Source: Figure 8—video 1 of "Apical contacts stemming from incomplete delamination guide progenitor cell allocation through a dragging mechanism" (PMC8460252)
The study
Dorsal forerunner cells (DFCs) are a small group of progenitors that form Kupffer's vesicle, the zebrafish laterality organ. They arise at the dorsal margin of the late blastula and travel towards the vegetal pole during epiboly. The authors use live imaging and mechanical and genetic perturbation to ask what guides them.

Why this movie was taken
It is a close view of DFCs in a living Tg(sox17::GFP) embryo, with no perturbation stated. GFP fills the DFCs; the transgene also labels endodermal cells. The lookup table is inverted, so stronger GFP looks darker on a pale background. Single panel; each frame is a confocal z-stack maximum projection, so cells at different depths overlap. Dorsal view, animal pole to the top, vegetal to the bottom. Red labels name the "main cluster" and "clustering DFCs"; arrows are the authors' marks. Starts at 60% epiboly (7 hpf); printed clock 0 to 62 min; frame interval not stated. Scale bar 20 µm.

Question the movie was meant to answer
How do DFCs at the edge of the main cluster and DFCs lying apart from it behave over time, in shape, position and relation to one another?

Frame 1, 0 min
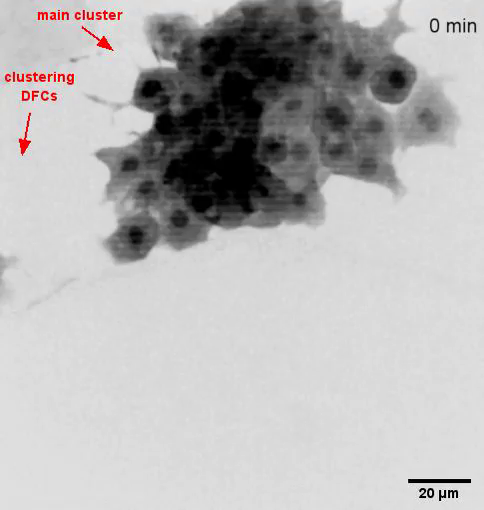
Dorsal forerunner cells (DFCs) are gathered at the dorsal margin as a loose, cohesive group, with some sox17::GFP cells still lying apart. From other work, DFCs sit between the enveloping layer (EVL), a thin surface epithelium, and the yolk syncytial layer. They arise from dorsal surface cells, keep small apical attachments to the EVL, and move vegetally as those layers spread over the yolk. They later form Kupffer's vesicle, whose cilia drive the flow that sets left-right asymmetry, so scattered cells could compromise the organ. The movie tests how edge and separated cells keep up with the group or join it.

At 60% epiboly the main cluster is over 100 µm wide and multilayered or tightly packed at its core, where GFP from overlapping cells sums in the projection. Individual cells, with GFP strongest over their nuclei, are resolved at the rim. Some rim cells are rounded, whereas others extend pointed protrusions into cell-free space in several directions, so the edge looks exploratory rather than led by one front. Fine GFP-positive strands lie beside the cluster, probably protrusions or retraction fibres. Part of a separate cell is just entering view laterally, near the level of the cluster's vegetal edge; it may be a DFC, but sox17 also marks endoderm.

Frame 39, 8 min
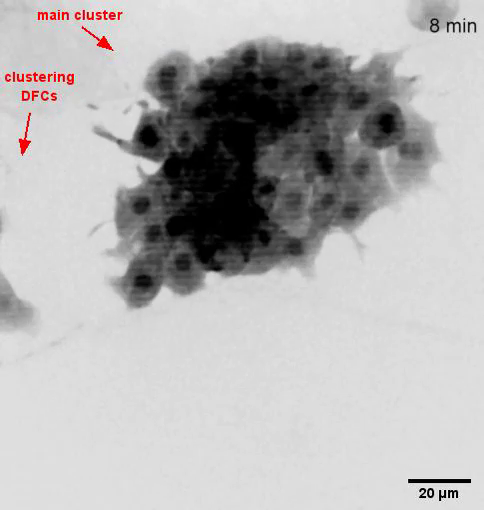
The DFC cluster is travelling vegetally as a cohesive group. Most rim nuclei have shifted 12–15 µm in 8 min (about 1.8 µm/min) while largely keeping their neighbours. A faint line just vegetal to the cluster advances by a similar distance, so the cells may be riding on a moving tissue. The line arches toward the animal pole where the cluster meets it, as an EVL margin held back by attached DFCs would; in another movie of this study, the margin bends in the same way at labelled DFC attachments. Here the tissue is unlabelled, and embryo drift is possible.

Within this shared movement, flank cells also shift inward: the outermost one moves about 5 µm toward the core and packs against its rounded neighbour, so the cluster narrows slightly. Rim protrusions turn over within minutes. One flank cell extends a thick process laterally, away from the group, while a broad vegetal point elsewhere thins to a filament. This suggests protrusions probe for contacts rather than set the direction of travel.

The separate lateral cell enters further and extends a tapered edge toward the cluster; too little of it is in view to measure its pace. A weakly GFP-positive rounded cell enters on the animal side; its identity is uncertain.

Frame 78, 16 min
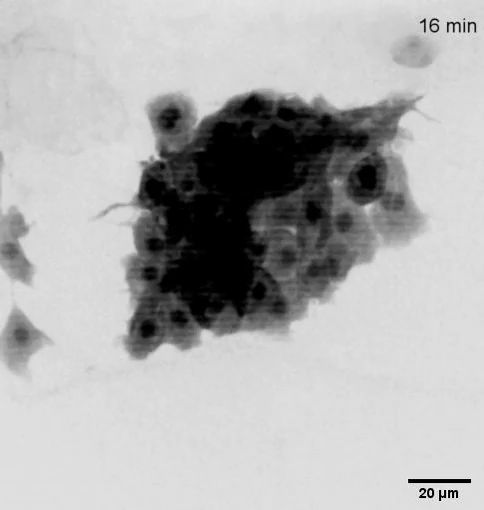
The DFCs keep travelling vegetally at about 1.8–2 µm/min. The faint line ahead and the weakly labelled animal cell advance at a similar pace, as expected if a shared moving tissue carries them. The lower of the separate lateral cells does not keep up: once its nucleus is in view, after about 11 min, it makes only about 1.1 µm/min. Embryo drift therefore cannot explain all the movement, and this cell is probably coupled less firmly to the moving layer.

The cluster narrows by several micrometres without lengthening, mainly as rim protrusions withdraw and one flank's outer cells shift about 5–6 µm inward, straightening that edge. Its projected area hardly changes, so this is tidying of the outline more than overall compaction. Summed GFP intensifies in the core, through overlap, reporter accumulation or both. The animal cell shifts inward too, so wider dorsal tissue convergence may contribute.

Rim cells withdraw the thick lateral process and form a new thin filament nearby, while the opposite animal-side corner stretches into a tapered, trailing process. One animal-side cell lags slightly, tethered by a narrow neck, suggesting that adhesion keeps stragglers attached.

At least three separate cells are now visible where the authors marked clustering DFCs. They move medially, but about 23 µm still separates the nearest from the cluster, with no contact visible.

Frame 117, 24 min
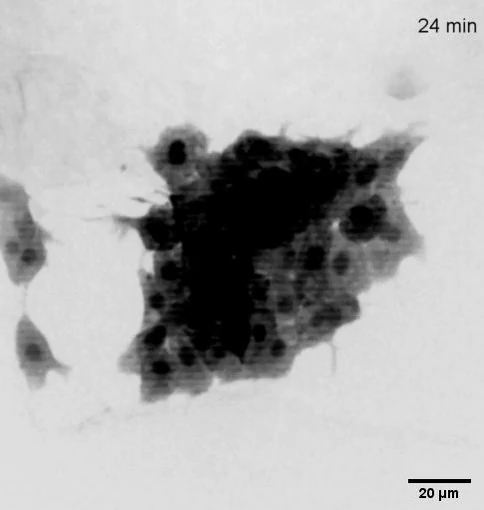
The separate lateral cells now lag clearly behind the cluster and drift toward it. An upper one advances only 1–2 µm vegetally but 4–5 µm medially; the lower one's nucleus moves about 5 µm in each direction, while most DFCs travel about 11–13 µm vegetally and the faint line ahead about 15–16 µm. The lateral cells may be less firmly coupled to the moving layer, or crawling or converging inward. The line also begins to outrun the cluster.

A clear thin strand links two lateral cells, and the lower one points a process toward the cluster. The nearest flank cell broadens a protrusion toward it, narrowing the gap from about 23 to 16–18 µm, still without visible contact.

The animal-side straggler gains broader contact with its neighbours, so adhesion is probably drawing it in. Beside it a notch opens from about 19 min as a rounded flank cell separates partly, withdraws its old filament and sends out several new processes. Overall width barely changes because protrusions mask slight inward movement of outer nuclei. Pale seams between cells also fade; tighter packing is possible, but the isolated lateral cells brighten too, so GFP accumulation probably contributes.

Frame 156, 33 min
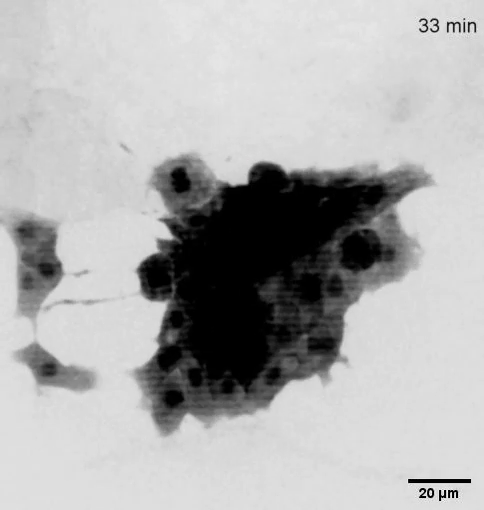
Flank and separate lateral cells are now reaching across the space between them. The rounded flank cell sends out successive filaments; one spans much of the gap by 27–28 min and breaks up or retracts. A second grows from its vegetal side after 30 min and by 33 min stretches about 30 µm to the upper lateral cell's edge. This is the first probable contact, although the projection cannot prove it. The lower lateral cell elongates a blunt process toward the cluster, narrowing its gap to about 11–12 µm. Lateral nuclei move 5–6 µm medially, but without clear acceleration after bridging, so pulling is unproven.

The cluster slows to about 1.2–1.3 µm/min vegetally. The faint line ahead slows less, to 1.5–1.7 µm/min, so the cluster falls further behind it: transport still looks shared, but the coupling is not rigid. The flank cell slides farther, about 16 µm, so neighbours can rearrange. The cluster now compacts in projected area as well as outline, its vegetal half narrowing by about 9–10 µm as both flanks move inward. One cell on the animal rim rounds up and bulges out from about 27 min without visible division. The animal-side straggler stays attached but is not absorbed, so adhesion has retained it more than drawn it in.

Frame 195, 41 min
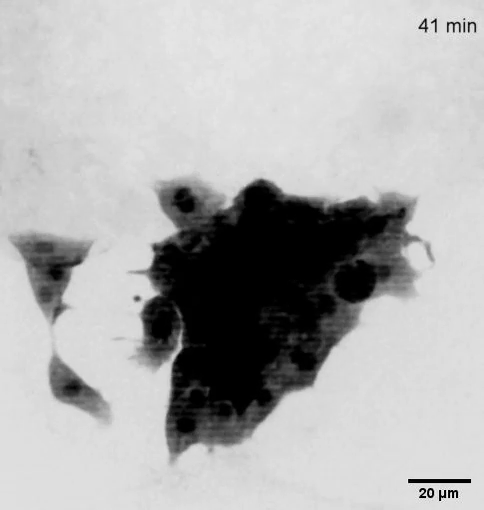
The probable bridge between flank and lateral DFCs proves transient: it persists at 34 min and breaks by 35 min. A GFP-rich remnant stays on the upper lateral cell at the point of contact, so the filament tip probably adhered there before the strand failed. The separate lateral cells stay linked by their own neck and still approach. The lower nucleus moves about 7 µm medially and 6 µm vegetally, so its inward movement does not require that bridge.

The cluster compacts faster than they approach. Its vegetal corner withdraws about 11 µm inward, both flanks smooth and its projected area falls by about 5%, widening the gap from about 12 to 15–18 µm. Cortical tension and stronger cell-cell cohesion could explain the smoother edge, but neither is measured here.

The rounded flank cell slides about 15 µm vegetally, nearly twice as far as the cluster's vegetal nuclei. A cleft opens beside it from about 40 min while it spreads a fringed protrusion outward and vegetally, remaining attached at its animal end; it probably loosens some junctions as it moves.

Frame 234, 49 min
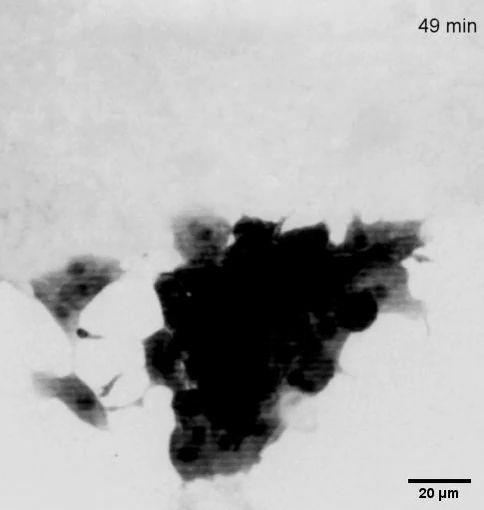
The flank DFC makes a probable contact with the lower lateral DFC. Its fringed protrusion narrows into a process reaching that cell by about 44–45 min, then thins to a beaded strand that still appears to span the gap at 49 min. This bridge outlasts the previous one, but fluorescence overlap cannot prove adhesion. The lower lateral nucleus moves only about 4 µm medially and 4–5 µm vegetally, while its leading tip hardly advances and a broad process opens at its rear, so there is no sign that the bridge pulls it faster. A second flank process pinches off at 48–49 min, leaving a fragment in the gap.

The flank cell travels about 10–12 µm vegetally, roughly level with the cluster. Its cleft closes to a speckled seam by about 46 min, but gaps reopen at its vegetal side by 48–49 min, so its junctions are probably loosened reversibly.

The cluster keeps its pace near 1.2 µm/min and its projected area falls by another 8%, while its smooth edge becomes lobed as rim cells round up. The animal-side straggler moves about 7 µm inward and dims from about 44 min, yet stays outside. A long trailing process at the opposite corner extends, then retracts.

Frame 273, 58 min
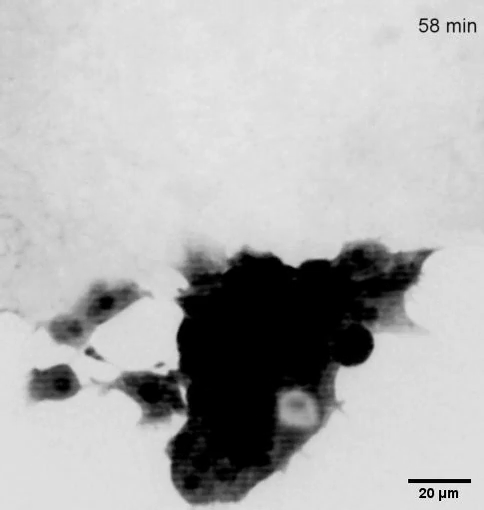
The lateral DFCs draw closer to each other while the flank DFC reaches out to meet them. The thin flank bridge stays detectable through most of this interval; from about 52 min the flank cell extends toward the lower lateral DFC and the link shortens to about 5 µm and thickens at 55–57 min. The flank nucleus ends about 12 µm farther vegetally and a few micrometres outward, with a new cleft behind it from about 57 min, so its contact with the cluster loosens again.

The lower lateral DFC does not join: it withdraws its leading tip about 9 µm, rounds up, and its nucleus moves about 8 µm outward and 5 µm back toward the animal pole. Meanwhile the neck to its upper neighbours shortens from about 10 to 3 µm, so it approaches them rather than simply retreating. Tension in that neck, contact-triggered retraction or loss of a vegetal attachment could explain this; none is measured. An upper lateral DFC advances about 8 µm medially.

The cluster continues vegetally at about 1.1 µm/min; its flank edge beside the gap smooths inward, but its projected area no longer falls. The animal-side straggler fades and loses its outline; it may be incorporating, sinking beneath the advancing deep tissue or partly obscured. A pale round patch stays fixed within 1 µm as DFCs pass it, and a similar pale disc covers the straggler, suggesting optical shadows more than cells.

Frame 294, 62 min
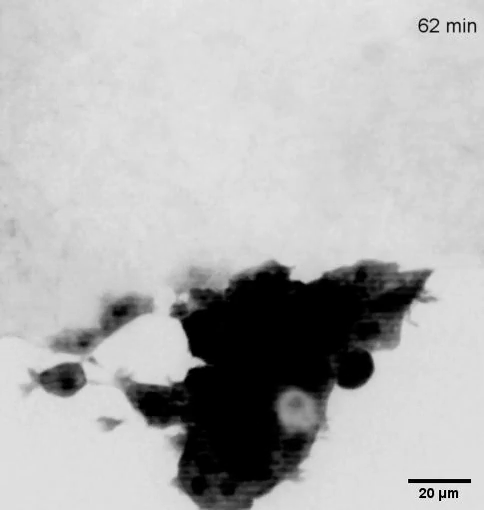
The flank DFC packs back against the main cluster, so its contact has opened and closed repeatedly. The cleft behind it closes into a broad apparent contact, its nucleus moves about 3–4 µm vegetally, and a small fragment lies beside it, probably part of a withdrawn protrusion. The thin strand to the lower lateral DFC persists to about 61 min as the gap widens to about 10 µm. A second fine strand, running through the GFP-rich remnant at the upper lateral cells' tip, reaches the flank cell by about 59–61 min, so the lateral group is now linked to it at two places. The lower lateral cell becomes spindle-shaped with a trailing process and moves only 1–2 µm medially, so traction through either strand is possible but unproven.

The two upper lateral DFCs move about 4 µm medially, narrowing the gap to the cluster to about 6 µm, but none visibly joins by the end.

A notch deepens between rim cells, while the opposite corner pulls in and leaves short filaments, probably retraction fibres. The animal-side rim, the rounded cell and the edge of the faint tissue advance about 4–8 µm, but visible vegetal nuclei move only 1–2 µm. The cluster therefore shortens slightly: transport is shared but not uniform, and its cells rearrange through reversible changes in contact.

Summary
DFCs travel vegetally as a cohesive group while edge cells remodel their shapes and contacts. Other work holds that DFCs keep apical contacts with the EVL and yolk syncytial layer during this movement (PMC12316458); those layers and contacts are unlabelled here. The main cluster moved about 1.5–2 µm/min until 24 min, then about 1–1.3 µm/min. A faint arched line ahead, probably the EVL margin, slowed less and outran it after 16 min, so transport looks shared but not rigid. The cluster first narrowed with little loss of projected area; between about 28 and 53 min its area fell by about a fifth, then held steady. Its core appeared denser, but isolated cells also gained GFP, so overlap is not the only cause.

Separate lateral cells, probably DFCs, lagged vegetally and moved medially. A thin neck linked them to each other from about 24 min and shortened after 49 min. A flank DFC bridged to an upper lateral cell at about 33–34 min, then to the lower one through a strand detectable for most of 44–61 min. The flank cell's own contact with the cluster opened near 40, 48 and 57 min and closed each time. Protrusions thus seem to maintain reversible contacts during shared transport, although pulling was not demonstrated.

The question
The movie answers this partly. Edge DFCs alternate between rounded and protrusive shapes, extend in several directions, slide past neighbours and usually stay attached (0, 16, 33, 49 min). Separate cells elongate, link to one another and approach mainly by medial movement, while lagging the cluster vegetally (16 to 49 min). They then draw together: the upper cells end about 6 µm from the cluster, while the lower one rounds up and moves outward and animalward toward them (49 to 58 min). None of these laterals visibly joins. The animal-side straggler fades by 58 min; incorporation, sinking into deeper tissue and obscured signal cannot be separated. One unperturbed embryo in projection cannot establish adhesion, force or the cause of approach.

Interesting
1. One rounded flank cell on the side away from the lateral DFCs, probably the same cell throughout, stays round for 62 min without visible division. It may be weakly adherent, arrested or dying. Persistence: fairly sure; cause: unsure. Test with histone, membrane and caspase reporters.

2. When the first bridge broke at about 35 min, a GFP-rich remnant stayed on the upper lateral cell until the end, and a new strand passes it at 59–61 min. Other fragments pinch off near 48 and 54 min. Strand tips may adhere and tear under tension. Remnant persistence: fairly sure; origin and tension: guesses. Test with membrane and F-actin reporters, and laser-cut a strand to measure recoil.

3. The upper lateral cells sit on the edge of faint tissue that advances at about 1.3–1.6 µm/min and later spans from them to the cluster's corner (49, 58, 62 min). This edge may be the deep-cell margin, carrying lateral cells inward without bridges and perhaps covering the straggler. Position: fairly sure; mechanism: speculative. Test by labelling all membranes and myosin, then ablating the margin or the strands separately.

